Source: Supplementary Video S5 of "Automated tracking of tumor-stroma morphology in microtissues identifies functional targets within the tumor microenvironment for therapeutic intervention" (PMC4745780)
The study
The authors grow human prostate cancer cells together with cancer-associated fibroblasts (CAFs) in 3D extracellular matrix, film them live for up to several weeks, and measure growth, motion and shape by automated image analysis.

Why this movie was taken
It demonstrates the shape-analysis step on PF179T CAFs expressing GFP (green), co-cultured with LNCaP tumour cells, which are not shown in the green channel. It is a single panel from an Incucyte FLR time-lapse, with analysis marks drawn on top. The software outlines each segmented fibroblast cluster and compares the outline with its convex hull to find extensions. Pale lines appear to be the outlines; cyan dots and red lines are probably hull or defect marks, but their colours are not explained. The matrix used (Matrigel, collagen or a mixture) is not stated for this movie. The general setting was one image per hour, and co-cultures were typically filmed for 14 days; no clock or scale bar is printed.

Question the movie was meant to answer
What shapes do the fibroblast clusters have, and do the number and size of their extensions change over time?

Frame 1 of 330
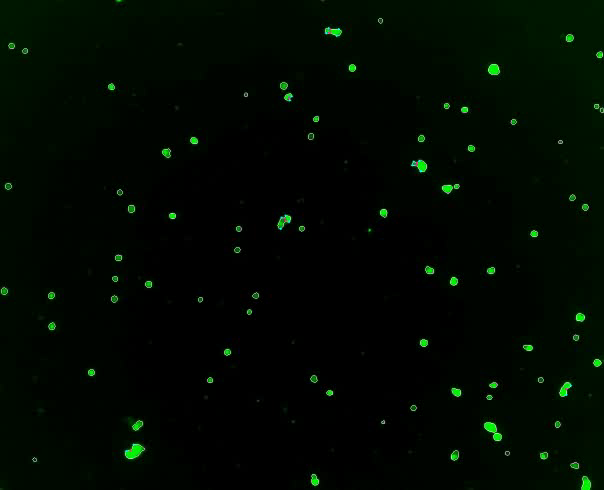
This microtissue pairs PF179T cancer-associated fibroblasts, reported by GFP, with LNCaP prostate tumour cells that share the matrix but are not shown, so the dark space between fibroblasts is not necessarily empty. Fibroblasts in 3D matrix generally grip fibres through integrins, push out actin-driven protrusions, and pull with actomyosin. In this way they elongate, migrate, find one another and remodel the matrix, and in tumours they can guide or support cancer cells. The experiment asks when such extensions form and whether they persist, by measuring where each fibroblast outline falls short of its convex hull.

At the start, the fibroblasts are scattered and mostly round, without long processes, as expected of cells recently detached and suspended in gel, before adhesion and traction have polarised them; the time since seeding is not given. Most objects are small enough to be single cells, while a few larger ones are probably doublets or clumps. Several of the marked indentations lie where two rounded bodies meet, so early "extensions" may reflect cell contact rather than protrusion. The GFP signal varies widely between cells, probably through differences in expression, cell thickness or depth in the gel. No fibroblast network connects them yet.

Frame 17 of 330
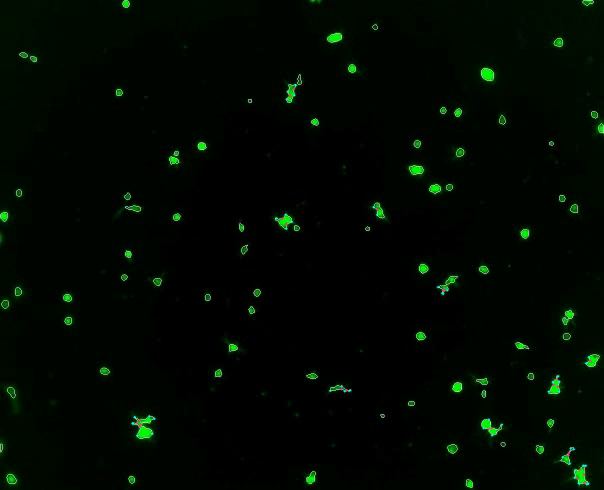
The fibroblasts are leaving their rounded state and beginning to polarise, but not in step. One isolated cell in the lower-middle part of the gel stretches into a spindle, others become angular or put out short processes, and many stay round. Actin-driven protrusion stabilised by integrin adhesion probably underlies this. Faint processes extend beyond some outlines, so the analysis probably misses the thinnest ones. At the large lower-left clump, the neighbouring fibroblast first branches, then joins it. The top doublet, by contrast, has smoothed and lost its marks, supporting the idea that early indentations could mark contact.

Cells around the periphery, including round ones, also shift steadily toward the centre, while central cells move little and new cells enter at the edges. This shared convergence suggests that fibroblast actomyosin traction is compacting the gel and carrying cells passively, rather than that each cell is migrating inward. Cell-independent gel settling or shrinkage could contribute. If frames are hourly, this took about 16 hours.

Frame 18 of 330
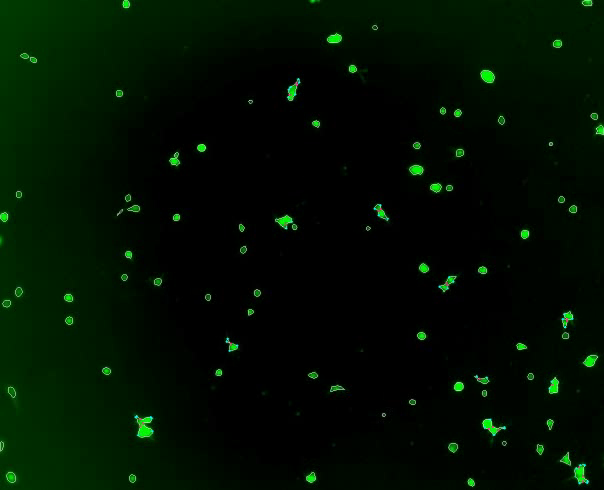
The fibroblasts are still polarising cell by cell, and this single step adds little net growth. Their thin processes look labile: the lower-middle spindle is shorter and has lost its marks, so its end has either retracted or dimmed below detection, while a cell near the top shows a clearer faint process. In fibroblasts generally, protrusions that fail to form firm adhesions are pulled back by actomyosin.

Most new marks do not show new protrusions. The triangular cell left of centre already had a faint process, which the outline now includes, and the sliver beside an elongated cell farther left is its existing tail, not another cell. Several close neighbours now share one outline, which could mean contact or just a bridged gap. Background haze rose along the left and top without matching cell brightening, so it does not indicate more GFP expression and may affect segmentation.

Peripheral cells drift slightly inward again, weakly consistent with continuing gel compaction.

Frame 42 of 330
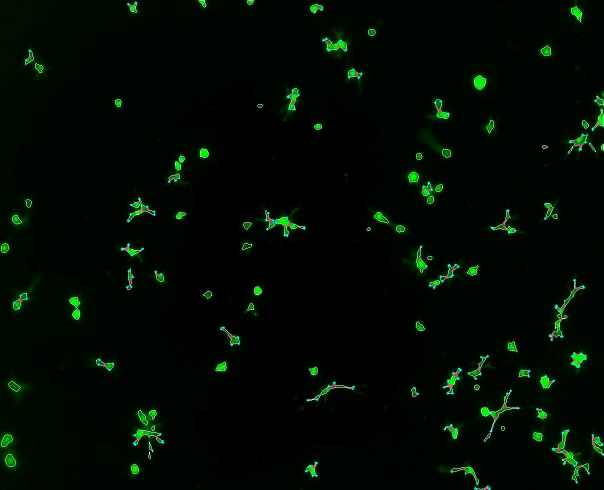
The fibroblasts have now switched broadly from rounded to spindle and star shapes, probably because adhesions now hold against actomyosin pull and let protrusions lengthen and branch. The lower-middle spindle, shortened last time, is now several times longer, so that setback was temporary. The central cluster and the formerly smooth top doublet radiate processes. These gains appear even where background haze was low and build up over many frames, so most are real growth, although a faint lower-right process existed well before its outline included it.

Contacts change both ways. The long right-hand chain combines upward extension with absorption of a small neighbour into its outline. The compact lower-left clump spreads its processes and breaks into several outlines, so its cells are probably loosening. Two round cells at left are drawn together while staying round, and peripheral cells keep shifting inward around a nearly fixed centre, further supporting gel contraction. Other bodies remain round, so activation is still uneven.

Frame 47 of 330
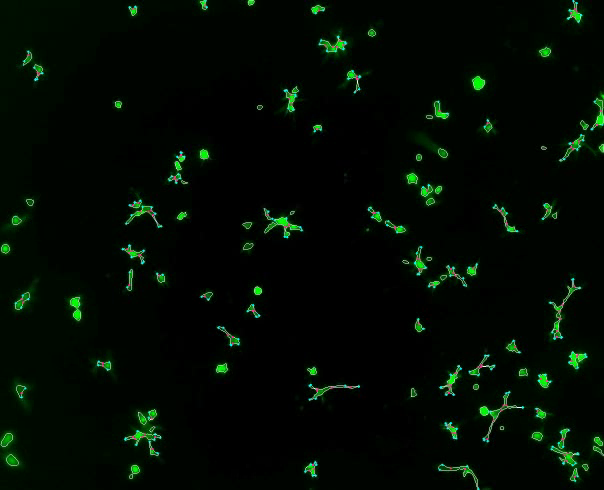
The fibroblasts are now remodelling their processes as much as adding to them, and single arms are exchanged within a few frames. A three-armed cell on the right loses its left arm while the arm beneath lengthens, making it L-shaped, then a bent spindle. This fits adhesion and traction shifting to favoured processes, perhaps along stiffer or aligned fibres, as fibroblasts do in other 3D gels. Other cells gain: the star-shaped cell left of centre lengthens an arm, and the lower-middle spindle now has a forked left end. Two neighbours right of centre appear to reach along a shared axis, but their intervening process is outlined first with one cell, then the other, so its ownership and any true contact are uncertain.

A separate piece beneath the lower-left clump rejoins its outline, so it was probably part of a process; this weakens my earlier reading of loosening cells. Several bright cells remain round, and inward drift is now slight.

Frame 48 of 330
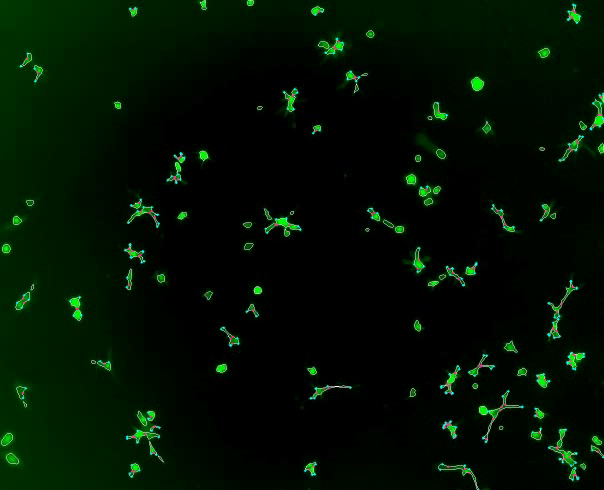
The fibroblasts keep their overall architecture through this single step, so the longer arms are stable from one frame to the next, while thin ends remain changeable or near the detection limit. The star-shaped cell left of centre, the large branched cell at lower right and the long right-hand chain hold their main arms. The lower-middle spindle loses its left fork and a little of its right tip, so that fork was either retracted or barely detectable.

Most other apparent losses are probably not biological: the central cluster and a branched cell near the top have arms in the same places, now outlined as separate pieces. The process between the two neighbours right of centre is also outlined alone, leaving its owner unresolved. Haze again rises at the left and top without matching cell brightening, so it may disturb these measurements.

A bright, round cell left of centre shows faint fine projections, suggesting that it too is probing the matrix. Peripheral cells shift slightly inward again, consistent with slow gel compaction.

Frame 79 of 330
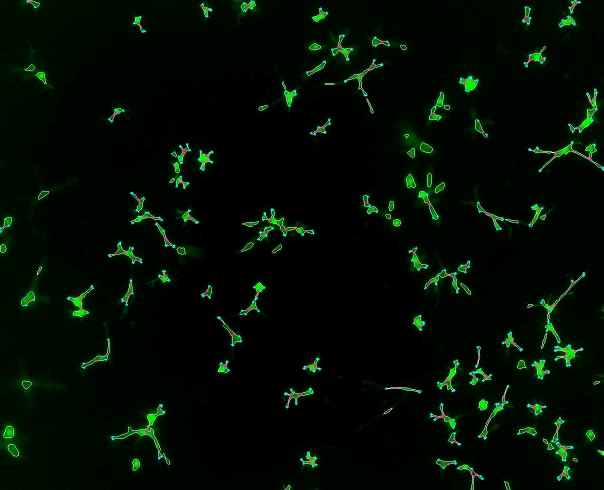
The fibroblasts keep activating, and most of those that had stayed round now spread. A small rounded object right of the lower-middle spindle stays compact for about the first dozen frames, then elongates and puts out faint oblique processes. In the last third it resolves into two thin bodies: one lengthens in place into a long bipolar cell, while the other slides away along an oblique process. Two overlapping cells may have come apart, or one cell may have divided; GFP alone cannot separate these. The bright round cell at upper right only begins to sprout short points.

Established cells redistribute protrusion rather than simply lengthening. The lower-middle spindle pulls in its long arm and becomes short and multi-armed, and the large lower-right branched cell gradually loses its right arm and narrows to a spindle. Arms that held between adjacent frames are therefore not permanent, probably because adhesion and traction shift among processes. Meanwhile, the upper-right cell and the top three-armed cell grow very long processes, and the lower-left clump merges into one branched body.

Peripheral cells at the top, right and bottom move inward and new ones enter, consistent with continued gel contraction. Haze has faded, yet several left-side cells have faint processes outside their outlines, so extensions there are undercounted.

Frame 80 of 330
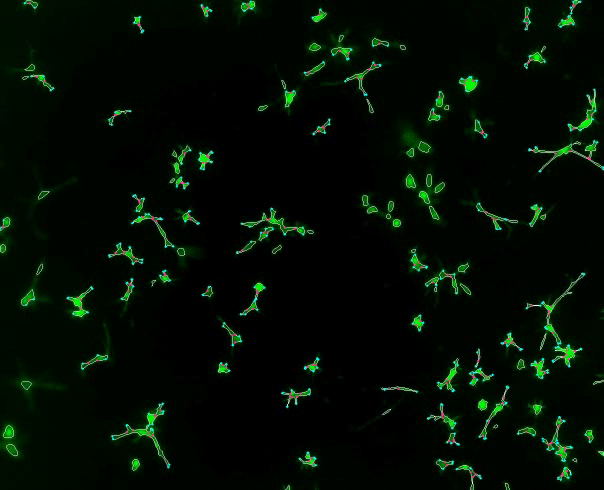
The fibroblast population keeps the same architecture over this single step, with no broad gain or loss of extensions. The larger branched cells hold their main arms, so their adhesions probably balance actomyosin pull at this timescale. The clearest candidate for growth is the small isolated cell at upper left, which now has a thin arm on its right side. Another cell, nearer the left edge, lengthens its outline at both ends, but it already had a faint tail, so part of that gain is detection.

Several apparent retractions are not real. The bent cell at lower left loses its upper arm from the outline, and the top three-armed cell loses a side process, yet faint GFP remains in both. The two neighbours left of centre now share one outline across a gap that was already narrow, so contact is plausible but unproven. Peripheral cells show no clear inward drift in this step.

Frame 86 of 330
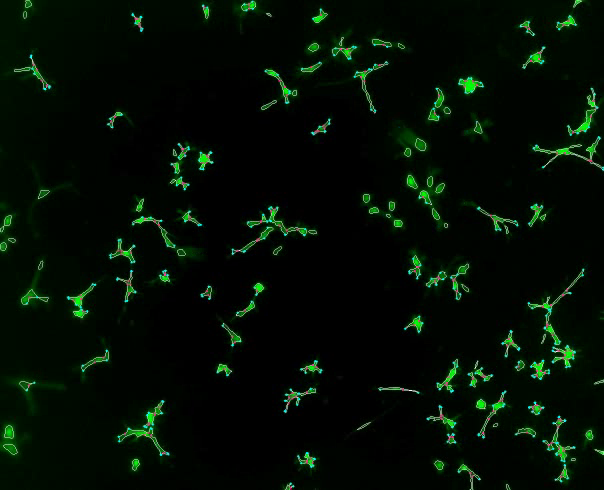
The fibroblasts keep exchanging arms within a largely stable layout, and individual cells redirect rather than the whole population elongating. The clearest gain is in a cell at upper middle, whose faint upward process becomes a thick, curved arm continuous with the body; cytoplasm has probably moved into it as its adhesions matured. The branched cell near the upper-left edge builds a long axis over several frames, partly along faint processes it already had. The short, multi-armed lower-middle spindle lengthens again, while the large lower-left cell shortens its lower arm late in the interval, probably as adhesions release under actomyosin pull.

The long right-hand chain and the thin bipolar cell persist. Two brief episodes of apparent mass rounding are focus loss, since the same arms return afterwards.

Near the centre, a round cell and the spindle beneath it no longer share an outline, so any contact was weak or only apparent. Inward drift is negligible, so gel contraction adds little here.

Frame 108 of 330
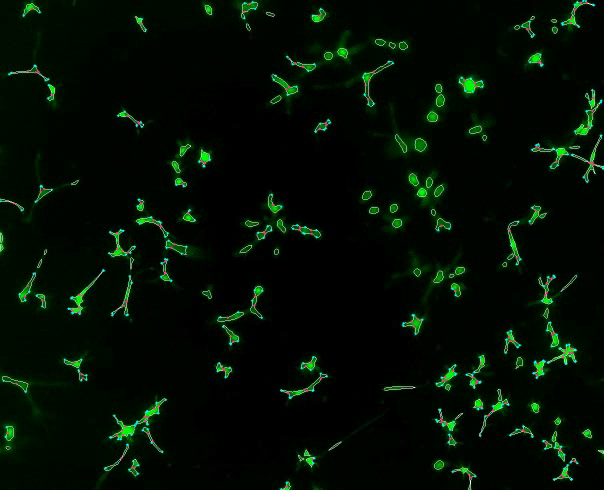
The fibroblasts are now redirecting arms, lengthening selected ones and, in one case, probably moving the cell body. Right of centre, a branched cell lengthens its lower arm, then withdraws its upper-left arm and ends as a steep, bent spindle. Probably, adhesions hold one process while actomyosin pulls in the other. The lower-middle multi-armed cell resolves into a smooth, curved spindle, a shape that then lasts. On the left, two cells extend long processes. A cell below them shifts outward while its neighbours hold position, so this is more likely migration than gel drift.

The round cell near the centre now has a downward process. It had shared an outline with the spindle beneath it, then the two separated again, so any contact was again transient or only apparent.

The central and right-centre clusters have not clearly lost their arms: faint, blurred GFP remains beyond some of their fragmented outlines, suggesting defocus or thinning processes. The long right-hand chain also splits in outline, although its upper arm remains in place.

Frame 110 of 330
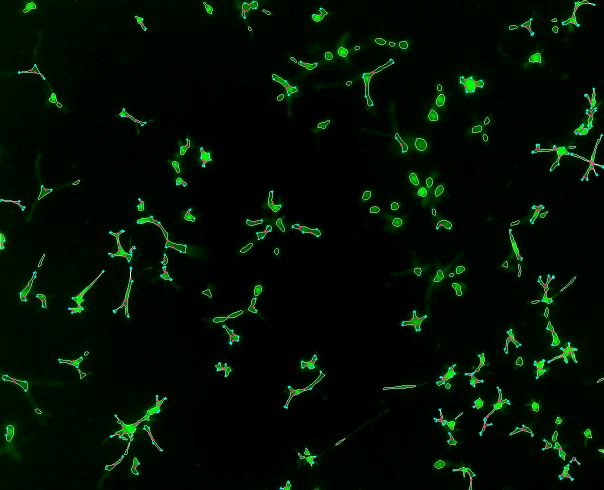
The fibroblasts keep their established layout, so most arms are held by adhesions over this short interval. The clearest change is in the lower-middle curved spindle, whose left end is now outlined as an angled, downward arm. A faint strand already pointed that way a few frames before, so the cell probably filled or strengthened an existing fine process while withdrawing or bending the old tip; the smooth shape I called lasting was only temporary.

The interval is more informative about depth. A brief focus shift blurs the peripheral fibroblasts into apparent spheres, while several right-centre and upper-middle cells sharpen into elongated or branched forms, then everything reverts. These cells lie at a different depth, so their usual rounded or fragmented outlines understate their extensions. This favours defocus over thinning in the right-centre cluster, and some cells I described as round may already be polarised.

Two neighbours on the left now share one outline across a narrow gap, so contact is possible but unproven. Inward drift is negligible.

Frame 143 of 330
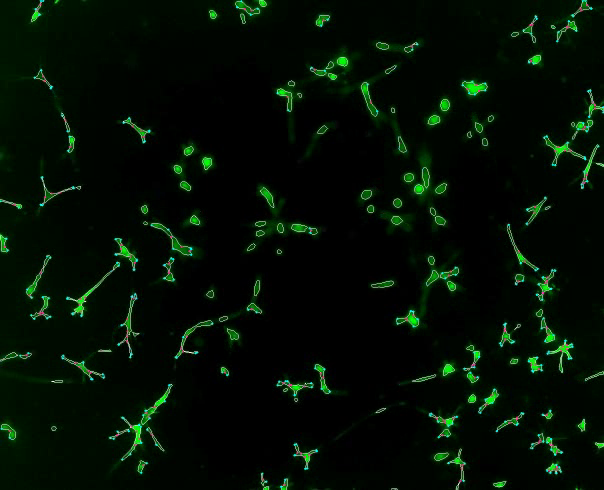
The fibroblasts are now relocating as well as exchanging arms. Near the upper-left edge, one cell body leaves its branched neighbour and moves downward, fastest early, with a faint strand remaining between them. Below centre, the bright part of a very thin, oblique cell slides quickly along its long process, then nearly stops, suggesting that the nucleus and cytoplasm are pulled along an anchored protrusion. Another body apparently leaves the right-centre cluster along a pre-existing faint leftward process. These unequal directions favour individual migration over gel contraction.

Reshaping continues: the lower-middle curved spindle shortens into a three-armed cell while its compact neighbour elongates, and the forked cell left of them builds a long, curved process. The steep, bent spindle on the right extends down to a branched neighbour and briefly shares its outline, then separates; their tips stay close, so lasting contact is unproven.

Repeated focus shifts, in both halves of the interval, reveal arms on apparently round right-centre cells, confirming that their roundness is often optical.

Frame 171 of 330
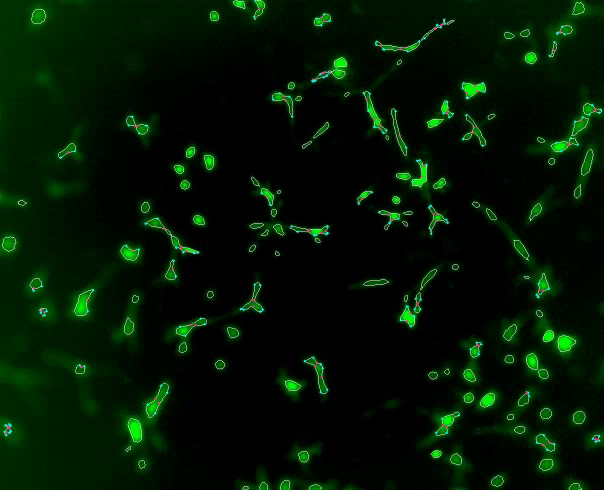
The fibroblasts continue to redistribute protrusions, and the sudden rounding of the peripheral cells at the end is a focus shift, not mass retraction. Their arms persist until shortly before, then blur into spheres just as the central and right-centre cells sharpen into star and spindle forms. A drug-like collapse or cell death would not resolve other cells this way, so extension counts here mainly reflect depth.

Before that shift, the steep spindle on the right gradually lengthens its upper process while its lower end stays beside the branched neighbour. This makes sustained contact, or a shared anchorage, more plausible but still unproven. In the right-centre cluster, a branched cell loses its right arm and becomes a curved spindle along its existing process toward a bright compact neighbour, probably as traction concentrates on that axis. A three-armed cell farther right stretches into a spindle, then partly shortens.

The thin oblique cell below centre shows small back-and-forth shifts, so its earlier slide was not sustained migration.

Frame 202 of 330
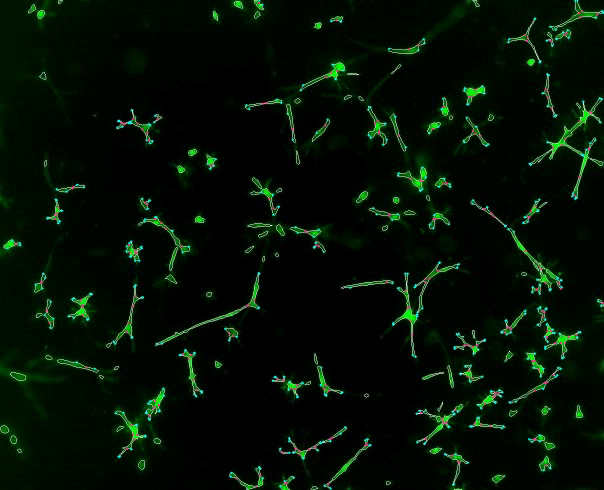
The fibroblasts return to star and spindle shapes across the periphery within a few frames, confirming that the mass rounding was defocus. Central and right-centre cells blur and sharpen again in between, so the higher count of extensions is not itself a growth burst.

Selected arms do change. The bright compact cell right of centre builds a downward arm gradually, becoming a four-armed star, probably as new adhesions stabilise that protrusion. The three-armed cell left of the midline ends with a very long leftward process. It grew along a strand leading to a lower neighbour, which then separated and moved downward, so the strand's original owner is uncertain. On the left, a star-shaped cell progressively loses its long upper arm while a nearby spindle stays sharp, favouring retraction.

The steep spindle on the right stays against its branched neighbour and repeatedly shares its outline, strengthening the case for contact without proving a junction.

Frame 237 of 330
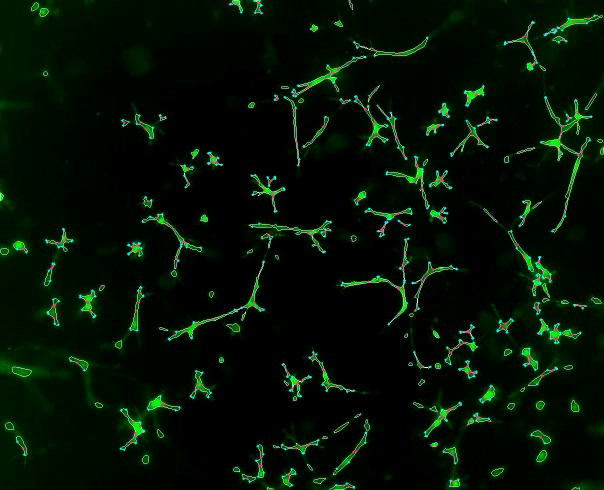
The fibroblasts keep relocating and exchanging arms, with sustained directional growth in a few cells. At far upper right, the spindle crossing the large branched cell lengthens steadily downward, while that cell's thick axis thins in the middle and opens into two star-shaped bodies, so it probably comprises at least two cells. The long strand left of the midline sprouts a downward side arm, then swells into a second body-like node while the original node persists. Cytoplasm may have shifted along it, but a second cell is also plausible, so I may have been wrong to assign the whole process to one cell.

At left, a small cell moves down toward a neighbour, then becomes a star; local shifts differ, favouring migration over gel contraction. A spindle at lower left progressively draws in its upper arm. The four-armed star right of centre changes late and fast: its upper arm lengthens and the base of its downward arm dims within a frame or so to a faint strand whose far end remains outlined. The arm has thinned rather than withdrawn, probably as cytoplasm moves toward the other arms, which now form a curved band.

Central arms blur and return with focus, so their reappearance is not growth.

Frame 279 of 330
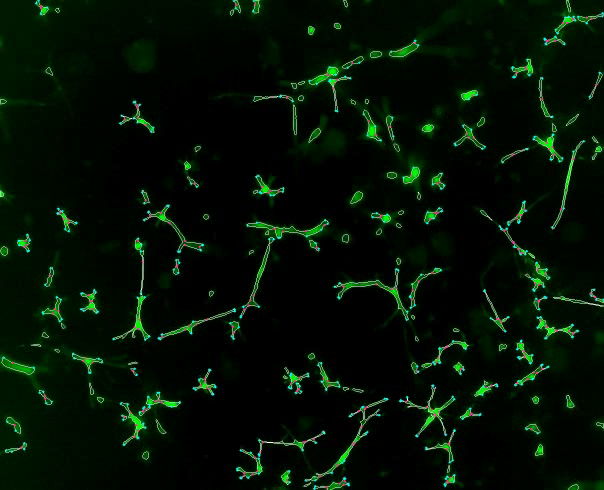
The fibroblasts are now concentrating protrusion on a few long axes, several of which reach neighbours. At left, a spindle extends steadily upward while splaying a forked lower end, then shares its outline with the small star above it. Adhesions at both ends probably let it lengthen under traction, but contact is unproven. Left of the midline, GFP-rich cytoplasm of the upper node spreads upward along a faint strand already leading to the central spindle. About two-thirds through, this thick axis meets that spindle's outline, then a small gap reopens. The lower node keeps its place, favouring two cells over one, although the strand between the nodes splits and rejoins in outline before staying split.

The three-armed cell right of centre gradually loses its upper arm and becomes a curved spindle along its thickening left and lower arms, probably because actomyosin withdraws the less anchored process. The separate curved spindle beside it persists. The lower-right star becomes multi-armed, partly along faint processes it already had, while a compact star above it becomes a spindle with a thin upward tail.

Rounding near the centre and top is again largely defocus, since arms there had briefly sharpened.

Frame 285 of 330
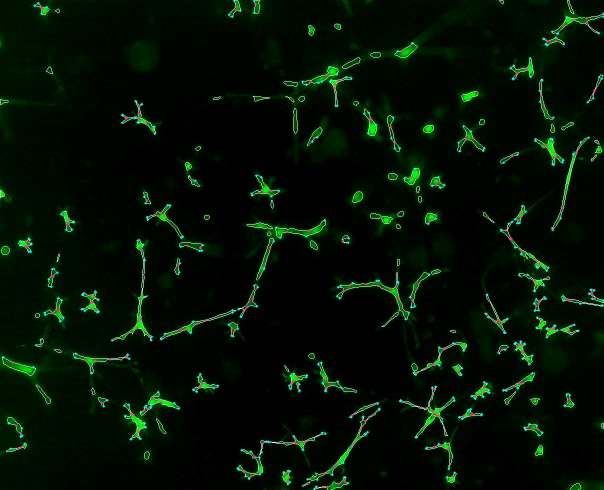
The fibroblasts keep their overall layout and adjust it locally, mostly by strengthening thin processes that already existed. On the right, the oblique spindle gradually becomes continuous with the small bodies at its lower end. The GFP between them brightens, and from about halfway through they are outlined together. Cytoplasm probably fills a shared process, or a neighbour moves into contact; GFP alone cannot separate these.

The curved spindle right of centre thickens a previously faint lower-left side process while its upper arm dims to a fragment. This again suggests that adhesion and traction are favouring one branch, and it shows that the upper arm was not fully withdrawn, as I implied earlier. At far left, a T-shaped cell likewise fills in its rightward arm along a faint strand.

The left spindle and small star stay joined in outline as their strand thickens, making sustained contact more plausible. Breaks in several other outlines are probably segmentation, and inward drift is negligible.

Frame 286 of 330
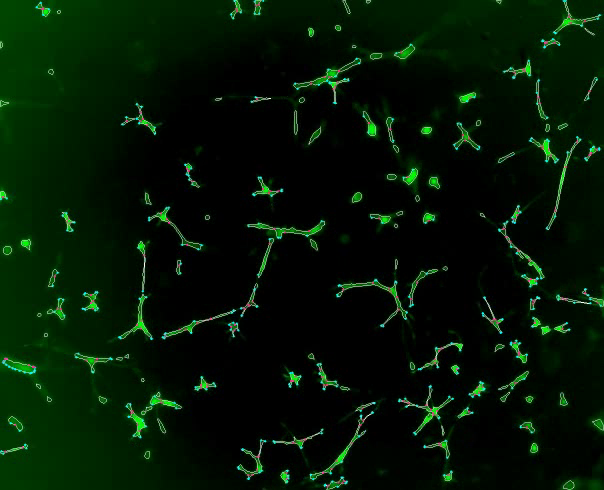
The fibroblasts keep their architecture through this single step, so their main arms, including the long strand of the left spindle and the lower-right star's many processes, are stable from one frame to the next. No arm clearly grows or retracts. At left of centre, a branched cell appears to lengthen its lower arm, but its outline has only absorbed the separate body that already lay at that arm's tip. The small pair above it and the upper-middle chain merge similarly, so contact remains plausible but unproven. The T-shaped cell's rightward arm is now outlined in pieces, not clearly withdrawn.

Cells on the right shift inward and those on the left move slightly the other way, while the centre barely moves. This convergence coincides with renewed haze at the left and top, as in frames 18 and 48, so those steps now look weaker as evidence for gel contraction: a change in medium or optics could cause both. Haze also hides fine projections on the left.

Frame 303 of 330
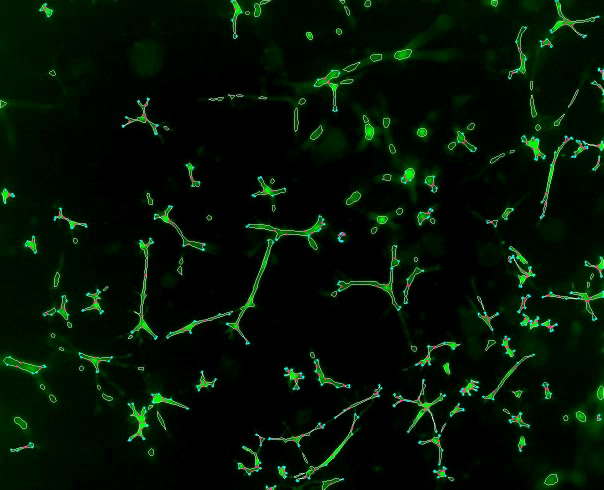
The fibroblasts are reversing some earlier branch choices while other long axes strengthen. Right of centre, the curved spindle quickly withdraws or loses to detection its newly favoured lower-left process, whereas its faded upper arm is again continuous for much of the interval. Adhesion and traction therefore seem to bias a branch only temporarily. At lower right, a short spindle lengthens steadily into a long one, first absorbing a separate fragment. At upper right, a compact cell swaps its leftward arm for a vertical axis. Left of the midline, a gap in a descending process fills by midway and stays filled, and its lower end takes in the small star beneath, so contact there is plausible but unproven.

Peripheral cells on the right shift inward progressively, farther than those near the centre, and new ones enter. This continues after the haze clears, so I discounted gel contraction too readily in the last note. Blurred arms around the upper-middle cells favour defocus over retraction.

